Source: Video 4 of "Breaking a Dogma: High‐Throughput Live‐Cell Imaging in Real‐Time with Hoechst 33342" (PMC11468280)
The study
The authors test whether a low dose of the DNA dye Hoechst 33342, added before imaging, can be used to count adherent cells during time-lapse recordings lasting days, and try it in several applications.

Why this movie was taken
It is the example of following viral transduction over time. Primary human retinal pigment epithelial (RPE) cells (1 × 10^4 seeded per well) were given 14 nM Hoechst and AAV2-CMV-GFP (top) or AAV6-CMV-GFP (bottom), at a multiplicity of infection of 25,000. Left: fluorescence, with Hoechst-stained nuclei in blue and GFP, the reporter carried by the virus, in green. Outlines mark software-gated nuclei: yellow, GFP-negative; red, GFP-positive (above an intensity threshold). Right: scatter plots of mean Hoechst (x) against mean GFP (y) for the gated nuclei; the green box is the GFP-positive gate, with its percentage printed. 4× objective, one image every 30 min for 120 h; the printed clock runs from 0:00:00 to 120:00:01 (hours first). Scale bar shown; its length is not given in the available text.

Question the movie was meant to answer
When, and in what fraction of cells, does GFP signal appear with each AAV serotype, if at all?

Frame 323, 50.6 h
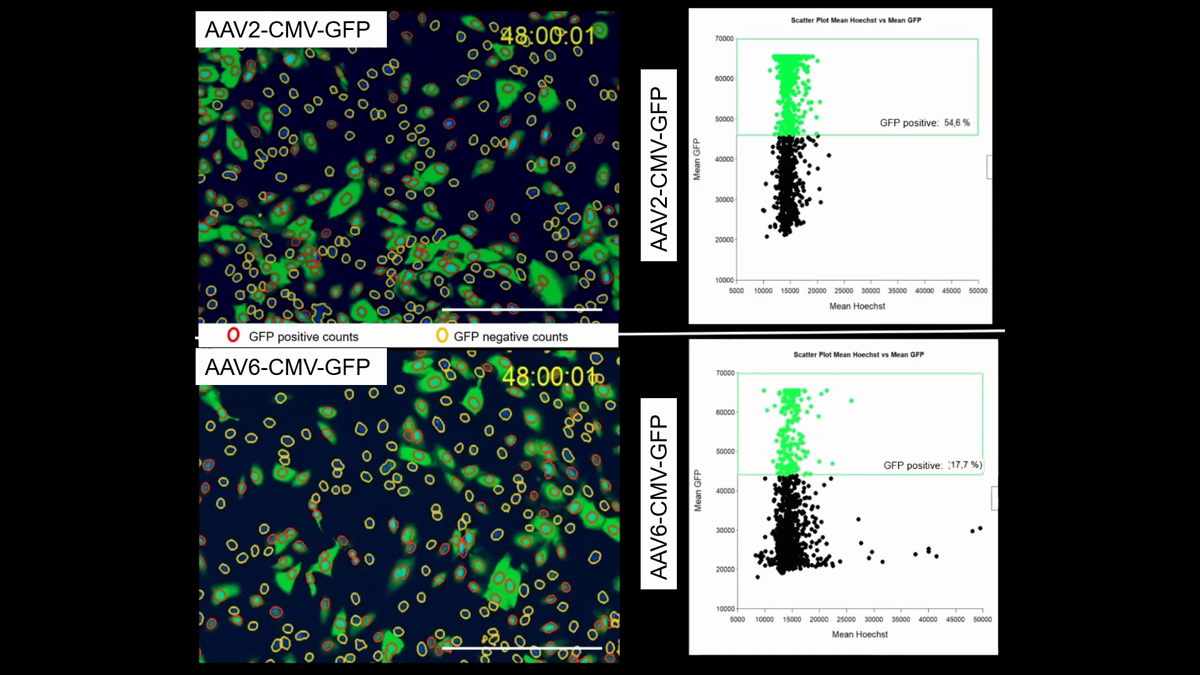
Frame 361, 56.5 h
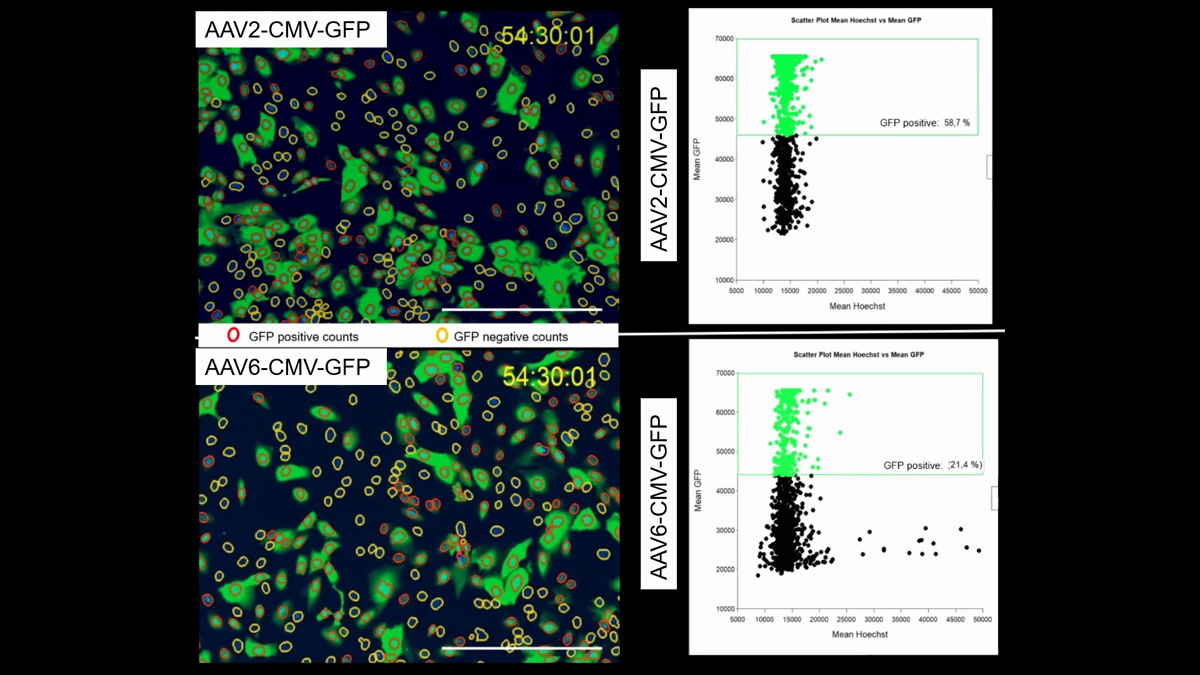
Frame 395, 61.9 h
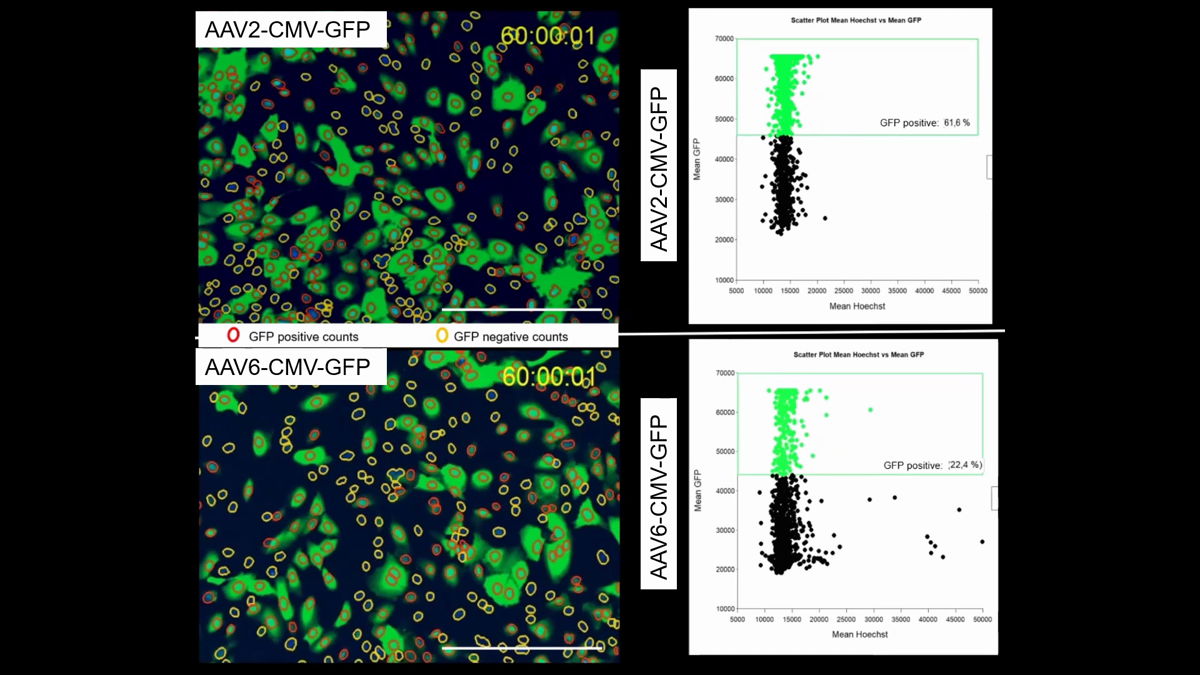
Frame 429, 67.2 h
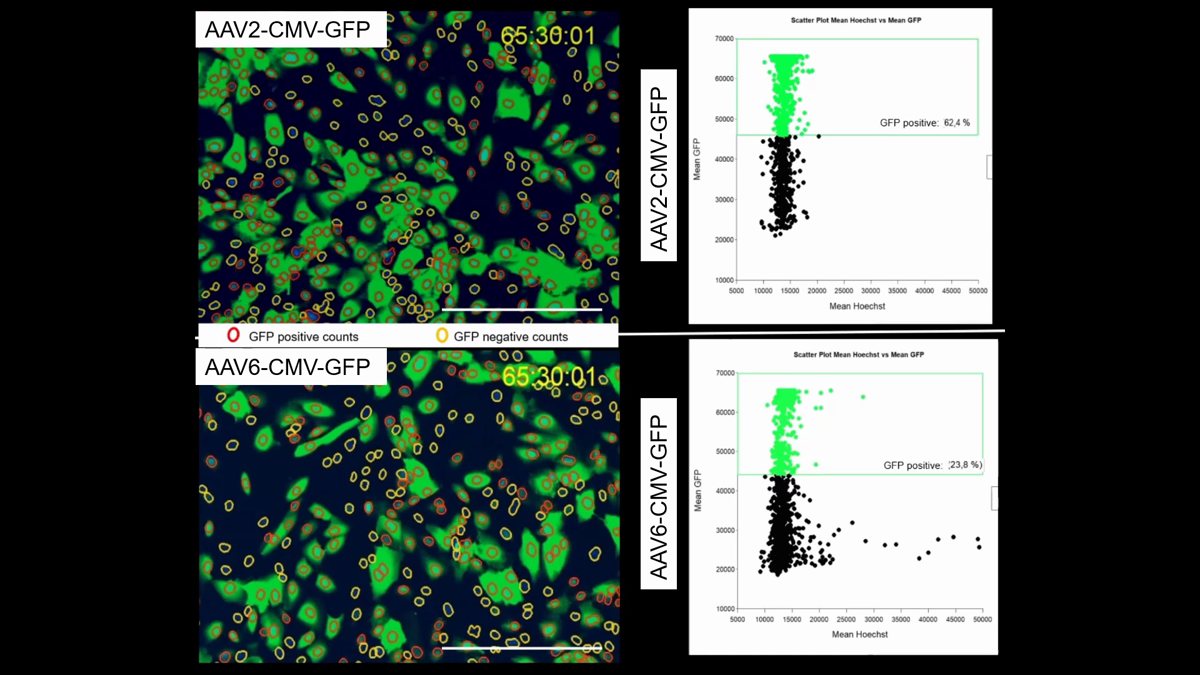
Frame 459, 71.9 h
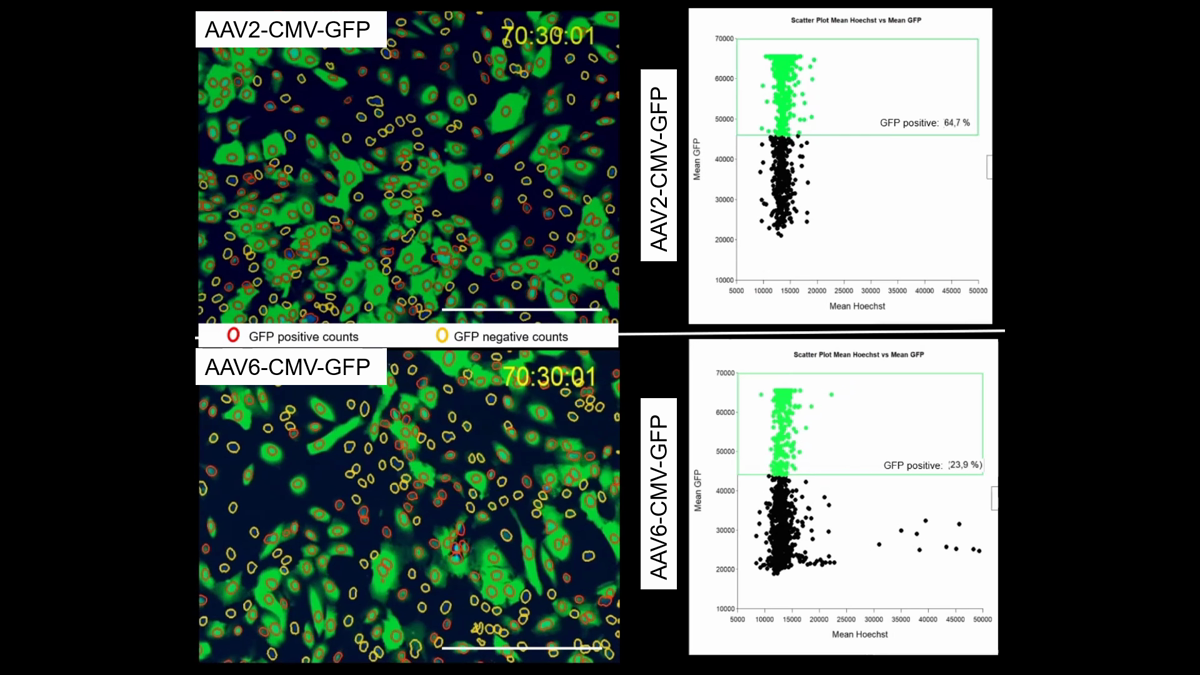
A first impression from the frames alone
The AAV2 field stops gaining nuclei at about 48 h while the AAV6 field keeps gaining. Seen, from the notes' outline counts: AAV2 goes 193, 210, 233, 264 by 48 h, then stays near 262-265 to 120 h. AAV6 goes from 211 at 48 h to about 240, with fluctuation. The AAV2 halt coincides with about half its nuclei being GFP-positive. Established: AAV genomes can engage DNA-damage signalling in some cells, and strong overexpression can slow growth. Inference: expressing cells may divide less, which would also help explain why AAV6 negatives later accumulate. Simpler readings are that the denser AAV2 field reached contact inhibition first, that merged outlines undercount crowded nuclei, or that migration or death balances division.

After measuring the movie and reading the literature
Cell counts level off in both virus wells
In the one field shown per virus, nuclei stop increasing at about two days with AAV2 and keep rising slowly with AAV6, but both end about 1.35 times their starting count and a virus-free field of another primary cell type also levels off, so the pause cannot be credited to virus expression.

The tests that would settle this cannot be run here: no virus-free RPE well, one field per virus, and no reliable division rate by GFP state. The count difference itself is real within these two fields. Over 181 segmented frames AAV2 goes from 197 nuclei to 266 at 48-56 h and 267 at 112-120 h; AAV6 goes from 179 to 214 to 244. From 51 h the slopes are +1.6 per day (interval includes zero) and +10.5 per day. Drift is too small to matter.

Does virus expression stop the cells? That reading is not supported, though not excluded. Both fields (2 of 2) end at 1.36 times their start; AAV2 gets there earlier. The top halves start with 82 and 84 nuclei and end at 112 and 114. Of AAV6's late gain of 30 nuclei, 23 lie in its lower half, which was sparser than AAV2's lower half (108 versus 151 at 48-56 h). Over 32 blocks, density at 48 h predicts late gain and serotype adds nothing detectable, although regression to the mean favours that result.

A stop also occurs without virus. The one untreated tenon field counted reaches 117 at about 51 h and stays near 120-125 from 63 h. The paper's Fig. 3d agrees, and Fig. 1d shows densely seeded ARPE-19 flattening. These are other cell types: they show that plateaus are common in this assay, not when mock RPE would stop.

Several measurements go against plain crowding. AAV2's top half stops earlier than AAV6's from a similar start (-0.3 versus +2.4 per day from 51 h). Density-matched blocks gained slightly more in AAV6 (+1.8 versus +1.1). The denser AAV2 field grew faster before 48 h. Its top half stops at about 113 while its bottom holds about 152. AAV6 negatives rise late while positives do not, which slower division of positives would fit, as would GFP falling below the gate. Bright GFP may also hide nuclei, more in AAV2.

By eye, 4 of 19 GFP-positive candidates at 24-72 h look like true divisions, so expression does not bar division at those times; late candidates are mostly outline splits.

The paper plots percent GFP-positive, not RPE number, for this experiment. rAAVeGFP raises G2 cells in primary human fibroblasts, so slowing by AAV is plausible and already known in kind. I prefer ordinary growth saturation with field differences, at about 0.65; its mechanism is untested.

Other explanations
A. AAV- or GFP-linked slowing of division (about 0.15 as main contributor). For: the halt coincides with rising GFP; AAV2's top half stops earlier than AAV6's; AAV6 negatives rise late (+11.7/day from 72 h) while positives do not (-1.5/day, interval includes 0); rAAVeGFP raised G2 cells in primary fibroblasts (PMC11338077). Against: top halves end at the same count; 4 of 19 GFP-positive candidates at 24-72 h look by eye like real divisions (a check panel b, #2, #12, #13, #16; unblinded); virus-free cells of other types plateau too. GFP falling below the gate would also raise negatives.
B. Undercounting under bright GFP (about 0.1 as main cause; plausible contributor). For: bright GFP more than 14 px from any counted nucleus rises from 622 to 3141 px in AAV2 (48 to 120 h); saturated sheets have fragmented or merged outlines. Against: AAV6 shows a similar rise (547 to 1902 px), and large spread cells give this signal without missing nuclei.
C. Migration (contributor). Estimated net inward flow at 84-120 h is about 9/day in AAV6, close to its gain, but about 8/day in AAV2 with no gain; inconclusive.
D. Death balancing division: no death dye here; untested.
E. Hoechst running out: the paper saw late count loss at the lowest doses in ARPE-19, not at 14 nM; weak, not tested in RPE.

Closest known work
PMC11338077 (opened at passages), nearest for the proposed mechanism: AAV2 and rAAVeGFP increased G2 cells in primary human fibroblasts; cell-cycle genes went down after AAV2. Same: AAV and cell cycle in primary human cells. Differs: direct cell-cycle assays with mock controls; fibroblasts, no live count; no AAV6 comparison in the passages read.
PMC11468280 (source, opened), nearest for the curve: virus-free plateaus in Figs. 1d and 3d, in other cell types.
PMC3640030 (opened at passages): rAAV2 versus rAAV6 transduction in primary human melanocytes; no growth comparison in passages seen.
PMC3219675 (not opened; opening lines): rAAV-induced p53-dependent apoptosis in human ES cells.
PMC6360060 (not opened; opening lines): serotype comparison including iPSC-derived RPE.
Left as new: only the two count curves of these AAV-treated RPE fields.

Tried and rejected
Counts without a size filter were higher (AAV2 about 300, AAV6 about 263 late) because fragments and gaps were counted; same shape. The first red/yellow classifier failed over green cytoplasm and was replaced. A check gave no output and was rerun in parts. Automated division candidates, per 24 h: AAV2 18, 18, 22, 10, 6; AAV6 14, 14, 17, 12, 0. Montages of 97 candidates show that many are splitting of touching outlines or passing cells, especially the 28 from 72 h on, so no division rate by GFP state is reported. The candidates also give no positive evidence that AAV6's late gain comes from division. Edge flow was too noisy. Total nuclei over replicates could not be read from the overlapping scatter points. GFP load in each half was not counted.

